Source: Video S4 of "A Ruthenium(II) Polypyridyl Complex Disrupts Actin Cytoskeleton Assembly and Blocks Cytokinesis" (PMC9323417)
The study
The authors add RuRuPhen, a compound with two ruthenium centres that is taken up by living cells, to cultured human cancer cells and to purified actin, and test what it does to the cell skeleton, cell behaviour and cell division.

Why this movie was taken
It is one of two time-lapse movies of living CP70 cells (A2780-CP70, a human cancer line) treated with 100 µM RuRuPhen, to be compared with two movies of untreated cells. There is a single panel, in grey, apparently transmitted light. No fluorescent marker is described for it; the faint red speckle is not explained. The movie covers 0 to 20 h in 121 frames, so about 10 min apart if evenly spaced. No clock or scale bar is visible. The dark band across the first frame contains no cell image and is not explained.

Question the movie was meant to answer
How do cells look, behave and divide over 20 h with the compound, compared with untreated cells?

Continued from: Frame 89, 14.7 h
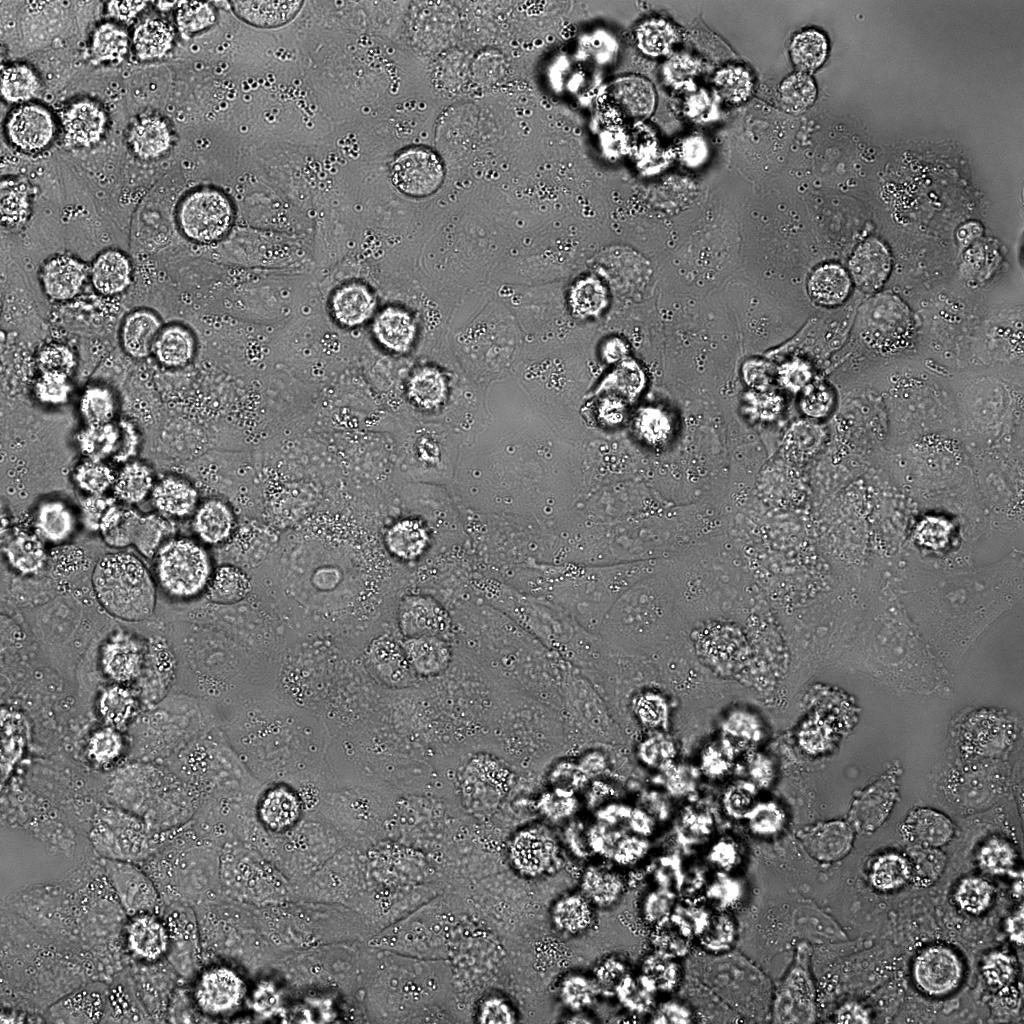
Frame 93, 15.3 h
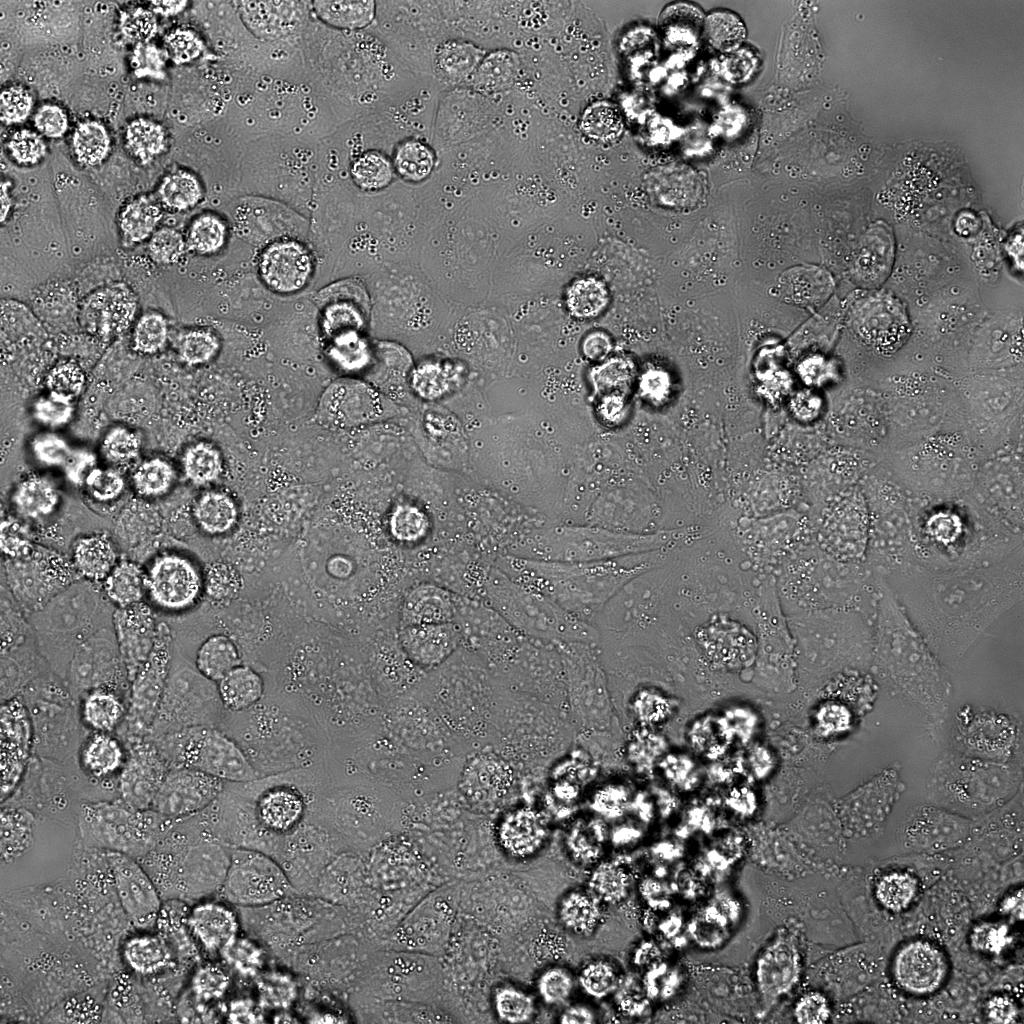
A cluster of divisions on the left shows that cells can still complete mitosis quickly at 15 h. Beside a large sphere near the upper-left chain, a flat cell rounds up by 14.8 h, shows a bar, probably its metaphase plate, at 15.0 h and is apparently two cells by 15.2 h. The sphere itself has probably divided by 14.8 h, leaving a group of four. Lower down, another cell is round by 14.8 h and paired by 15.2 h, and the sphere above the central gap divides between 15.0 and 15.2 h. Spindles and contractile rings must therefore still be working in these cells.

Re-adhesion also continues: the round pair at the top-right gap flattens, and two cells joined by a thin strand beside the lower aggregate spread by 15.0 h, probably sisters re-forming adhesions.

Yet a large sphere in the left-hand chain remains undivided, so delay or early death stays possible. The long-lived round pair shifts and partly overlaps without spreading, and the upper ring of loose cells compacts, consistent with cell-cell attachment outlasting substrate grip.

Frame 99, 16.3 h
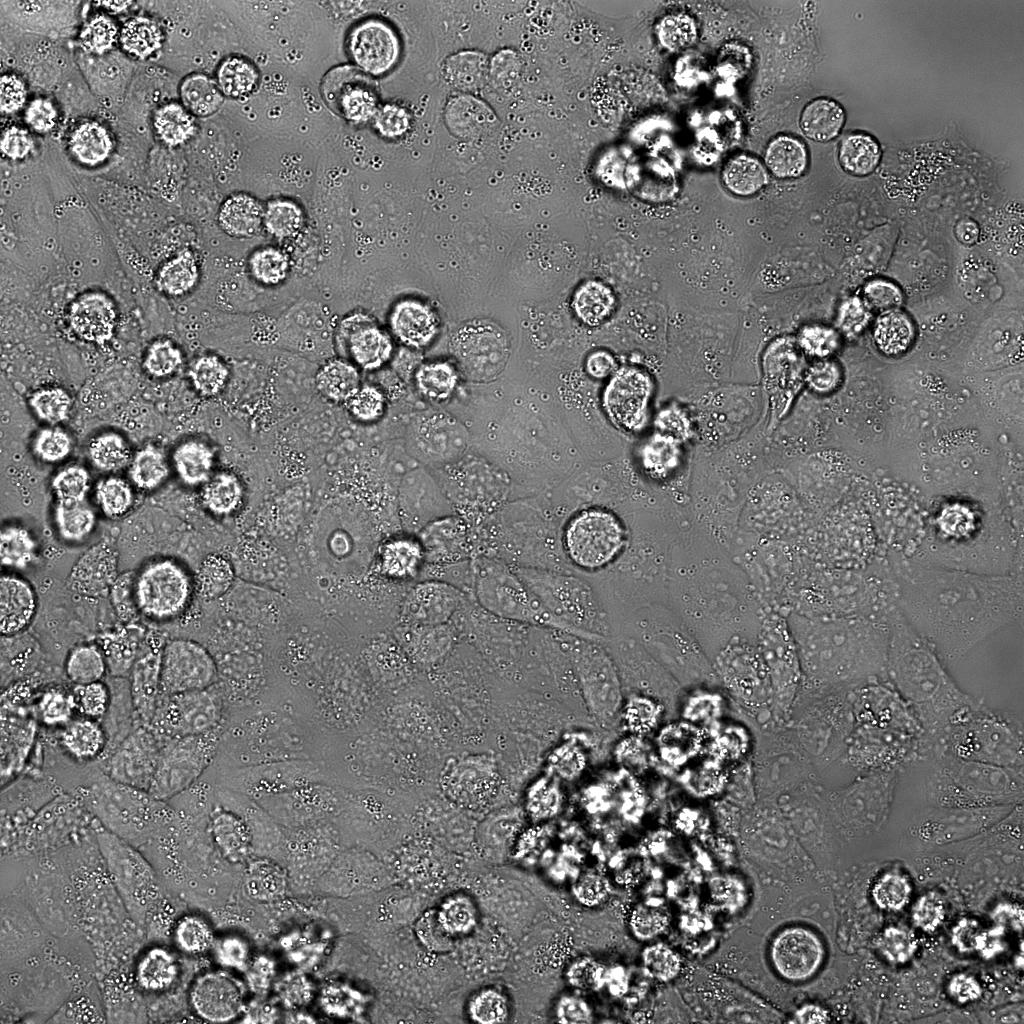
A wave of divisions runs through the sheet, so rounding, chromosome separation and furrowing still work at 16 h. Below the upper-right aggregate, a flat cell is a large oval by 15.7 h, round at 15.8 h, elongated at 16.0 h, probably in anaphase, and two cells by 16.2 h. Its neighbour divides 10 min later. By the right-hand cluster, another cell rounds by 15.7 h and splits by 16.3 h. Left of the central gap, a sphere shows a probable metaphase plate at 15.7 h and is apparently paired by 15.8 h. A new large sphere in the mid-sheet is probably next.

Re-adhesion still differs. At lower left a flat cell rounds by 15.5 h and pairs by 15.8 h; two cells there flatten by 16.3 h. One round cell in the right-hand cluster extends a tapered process onto the substrate. The long-lived pair drifts unspread, and the left-hand large sphere remains undivided, apparently for about four hours, strengthening the case for mitotic delay or early death.

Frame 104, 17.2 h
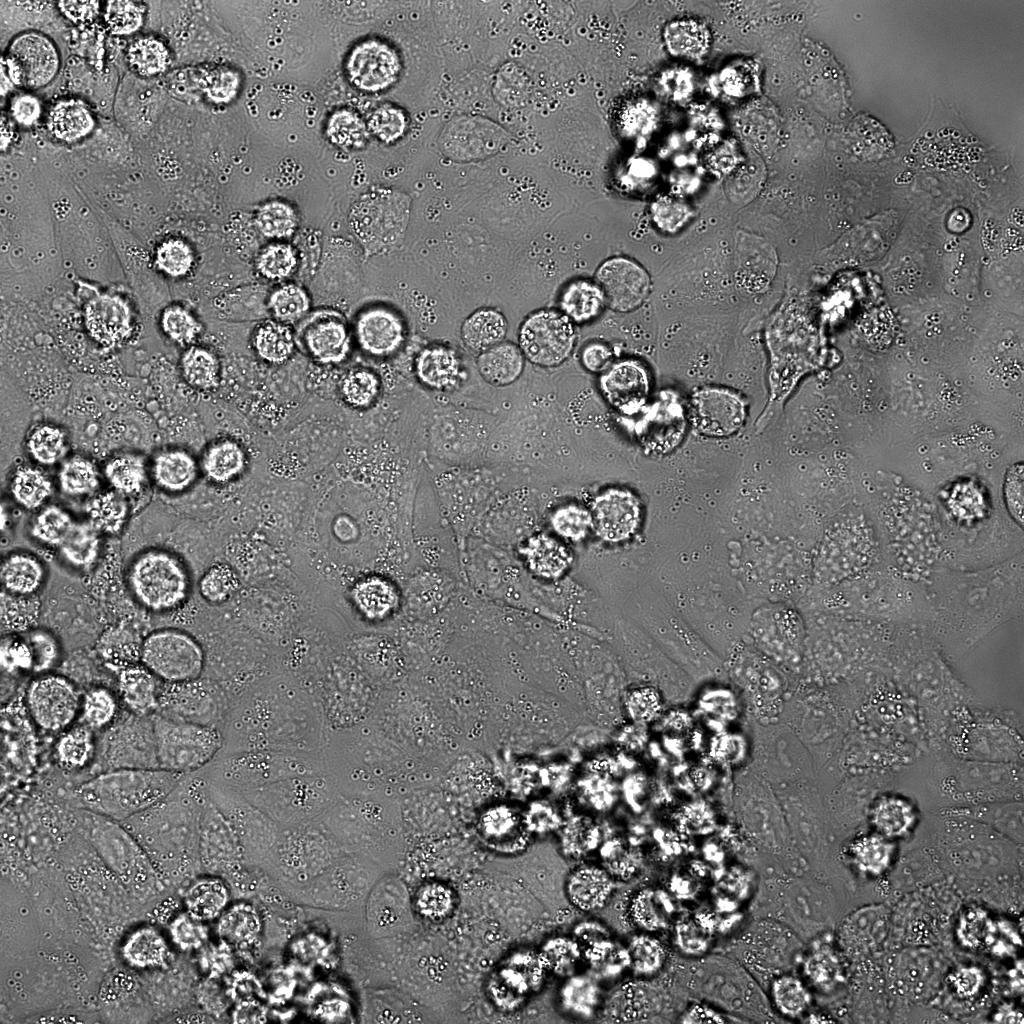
Cells keep entering and finishing mitosis at 17 h, often within half an hour of rounding. Right of the central chain, a granular rounded cell becomes a smooth sphere by 16.5 h, shows a bar, probably its metaphase plate, at 16.7 h and is two cells by 17.0 h. The large sphere at lower right splits by 16.8 h. Several flat cells beside the chain have become new spheres, so mitotic rounding still starts too.

Timing is uneven. A flat neighbour of the mid-sheet sphere rounds by 16.7 to 16.8 h and is probably two cells by 17.2 h, while that sphere, which I expected to divide next, roughens and stays whole, about an hour after rounding; slow mitosis or blebbing before death could explain it. The left-hand large sphere is still undivided after nearly five hours.

Actin-driven spreading also continues: the new daughters below the upper-right aggregate flatten within about an hour, and the cell with the tapered process broadens, keeping its tail.

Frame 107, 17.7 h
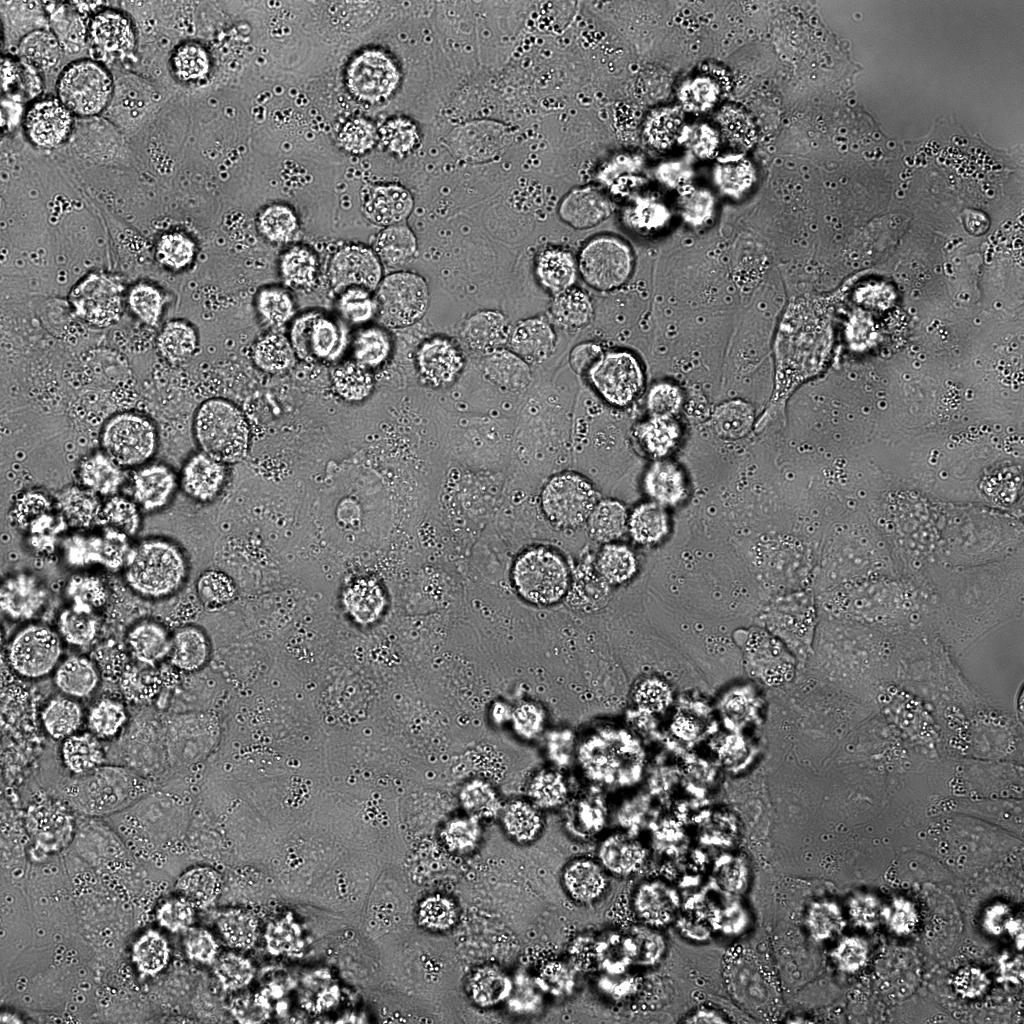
Mitosis intensifies locally: between 17.2 and 17.7 h cells still round, divide and begin respreading, apparently with working spindles and contractile rings. Beside the upper chain, a flat granular cell is a smooth sphere by 17.3 h and two touching cells by 17.7 h. On the left, an oval cell rounds at 17.3 h and is two by 17.7 h. The large sphere in the central chain elongates at 17.3 h, probably in anaphase, and is two cells by 17.5 h. The roughened mid-sheet sphere is replaced by 17.3 h by two smaller abutting cells, probably its daughters, so slow mitosis now fits it better than death. Below the chain, a spread cell draws up into a sphere, so cortical contraction also remains brisk.

The earlier central daughters are already flattening, about 40 min after separating. The tailed cell extends a second process around two round neighbours, further evidence of actin-driven protrusion.

Many clustered cells nevertheless stay round, and the left-hand sphere remains undivided after more than five hours. A sphere near the top edge is also unchanged since 16.3 h. Delay or early death therefore looks cell-specific, not a general mitotic block.

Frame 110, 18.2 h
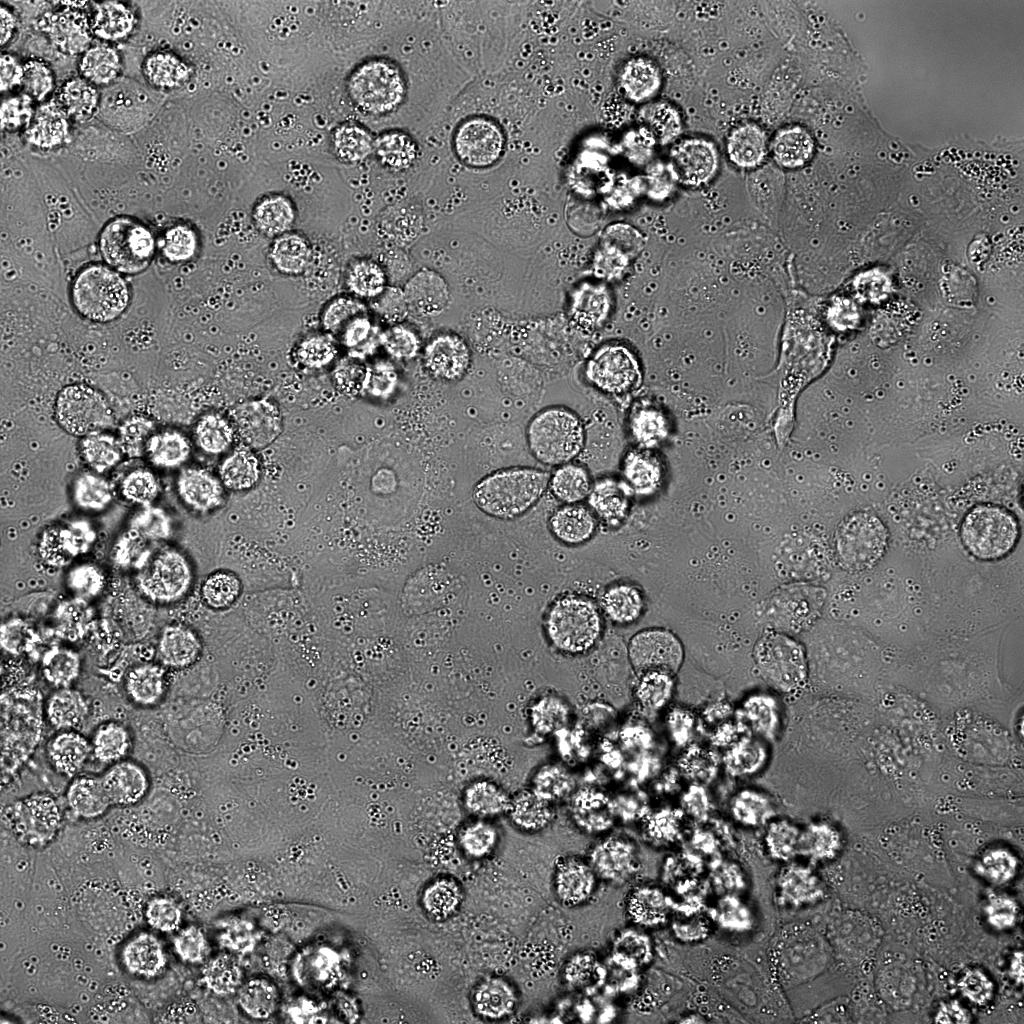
Mitosis remains active at 18 h, and one division is now caught during furrowing. At lower left, a flat granular cell is a smooth sphere by 17.8 h and a joined, waisted pair at 18.2 h, so spindle, cortex and contractile ring apparently complete their work within half an hour. The large sphere below the upper-right aggregate becomes two cells by 18.0 h. More cells enter: an oval flat cell near the top is a sphere by 18.0 h, and beside the central chain an angular spread cell becomes a smooth teardrop in ten minutes, as expected when adhesions release and cortical actomyosin contracts.

The three recent daughters at mid-sheet flatten by 18.0 h, while the tailed cell keeps its processes, so actin-driven spreading persists. Yet round cells from lower right drift into the large aggregate, reflecting poor substrate grip. The left-hand sphere apparently stays undivided beyond five hours, still compatible with mitotic delay or early death.

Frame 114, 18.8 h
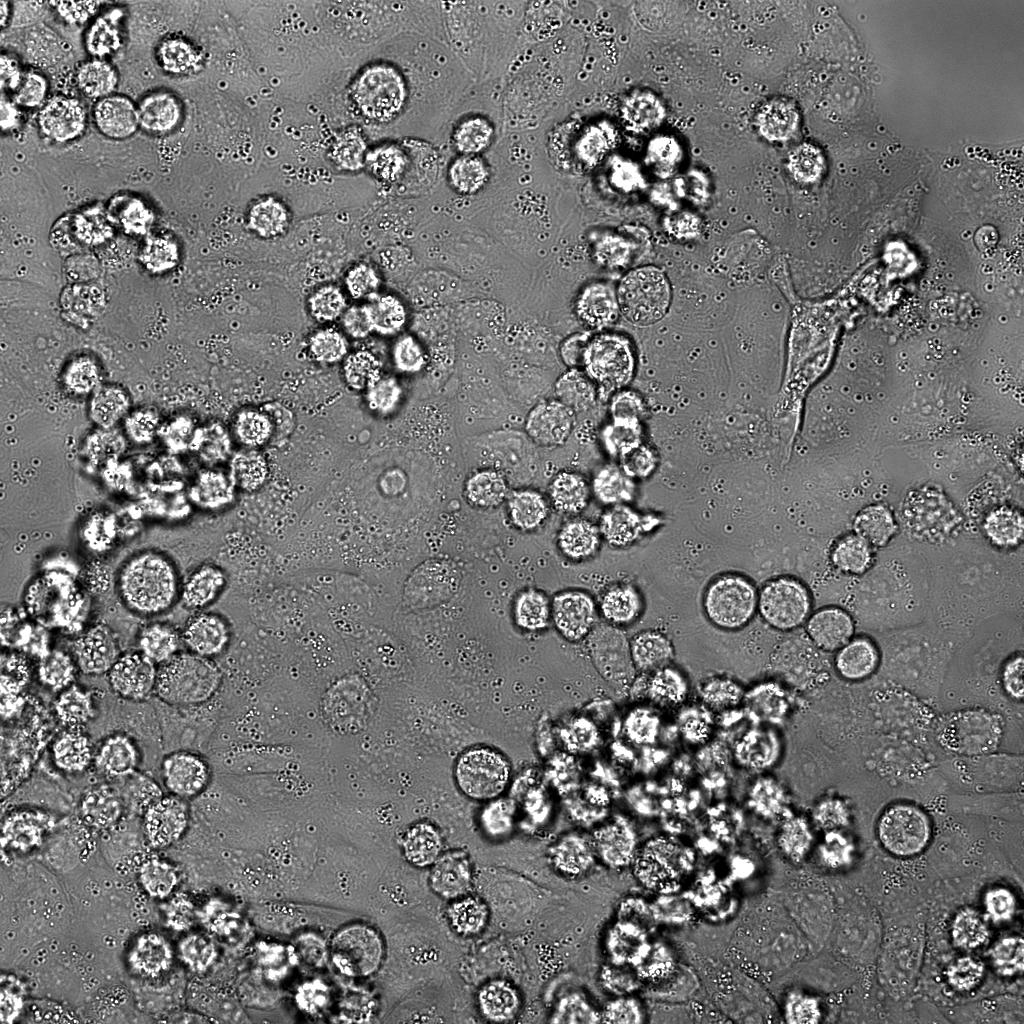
Mitosis speeds through another local wave at 18.8 h, with cortex, spindle and contractile ring all apparently working. At the right, an oval flat cell is a sphere by 18.5 h and two cells by 18.7 h; a sphere beside it has split by 18.5 h. Nearer the large aggregate, another sphere is paired by 18.8 h, and two more smooth spheres are probably next. To the right of that aggregate, a spread cell draws in to a pointed, fibre-trailing shape at 18.7 h and is a sphere ten minutes later, as adhesions release and cortical actomyosin contracts.

The teardrop I noted rounds at 18.3 h and is two cells by 18.5 h. Its large neighbour elongates, probably in anaphase, and has split by 18.7 h, its daughters already flattening. A rough sphere above the aggregate probably divides too, so roughness alone does not mean dying.

The tailed cell's arm persists toward its round neighbours. The left-hand sphere is apparently undivided after about six and a half hours, and the sphere near the top edge after two and a half, while cells around both divide.

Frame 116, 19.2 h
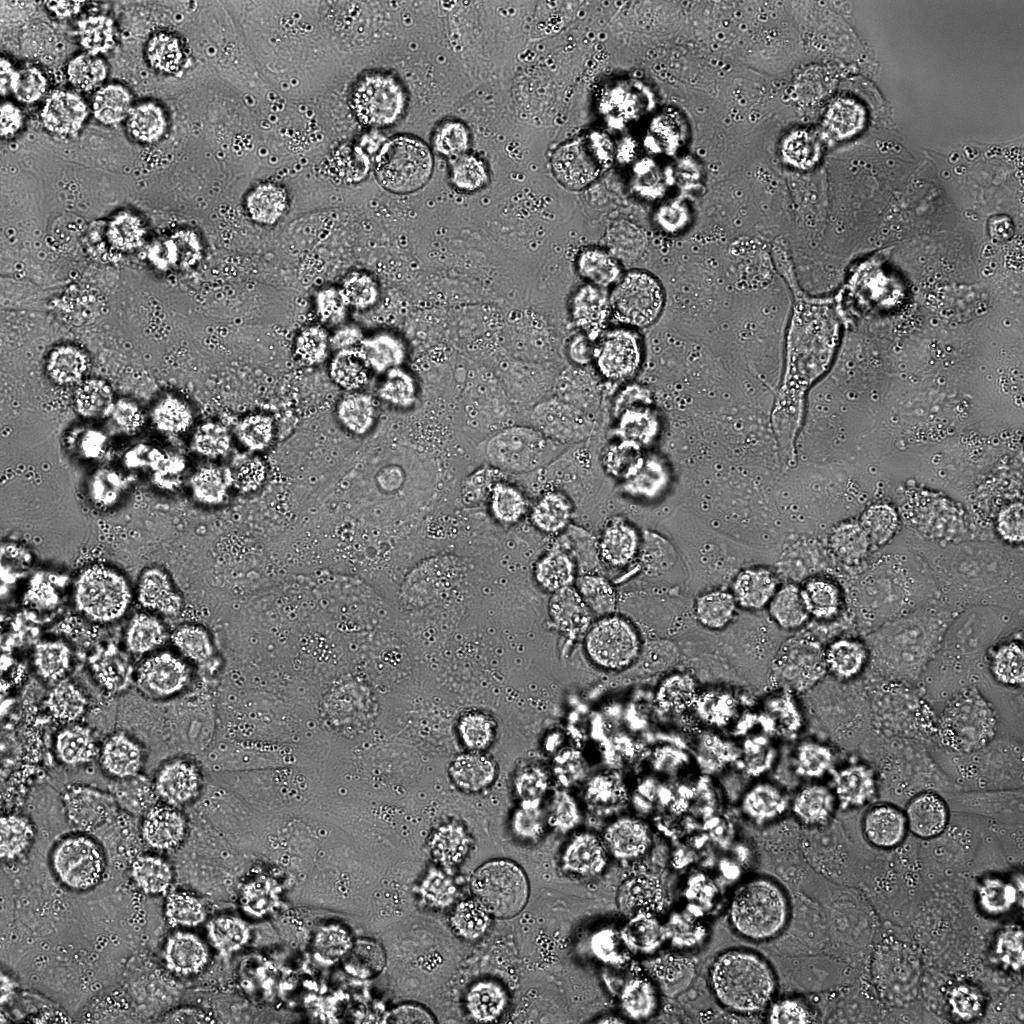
The mitotic wave continues at 19.2 h, with contractile rings apparently still separating daughters quickly. The two smooth spheres I expected to divide have become four cells, the first by 19.0 h. The sphere left of the large aggregate is also paired by 19.0 h, as is one beside the lower-left cluster. The fibre-trailing cell that rounded at the right is slightly oval at 19.0 h and two cells by 19.2 h.

More cells enter: below the aggregate, a spread cell rounds within ten minutes and another within about twenty, while a new lower-left sphere shows a probable metaphase plate. Brisk cortical contraction therefore persists.

Earlier daughters beside the central chain and at the right continue flattening. The tailed cell's arm shortens as its two round neighbours become a compact cluster against it, perhaps pulled in by actomyosin, though they could have drifted.

The left-hand sphere remains undivided after nearly seven hours, and its outline is rougher. Prolonged mitotic delay or early death still fits.

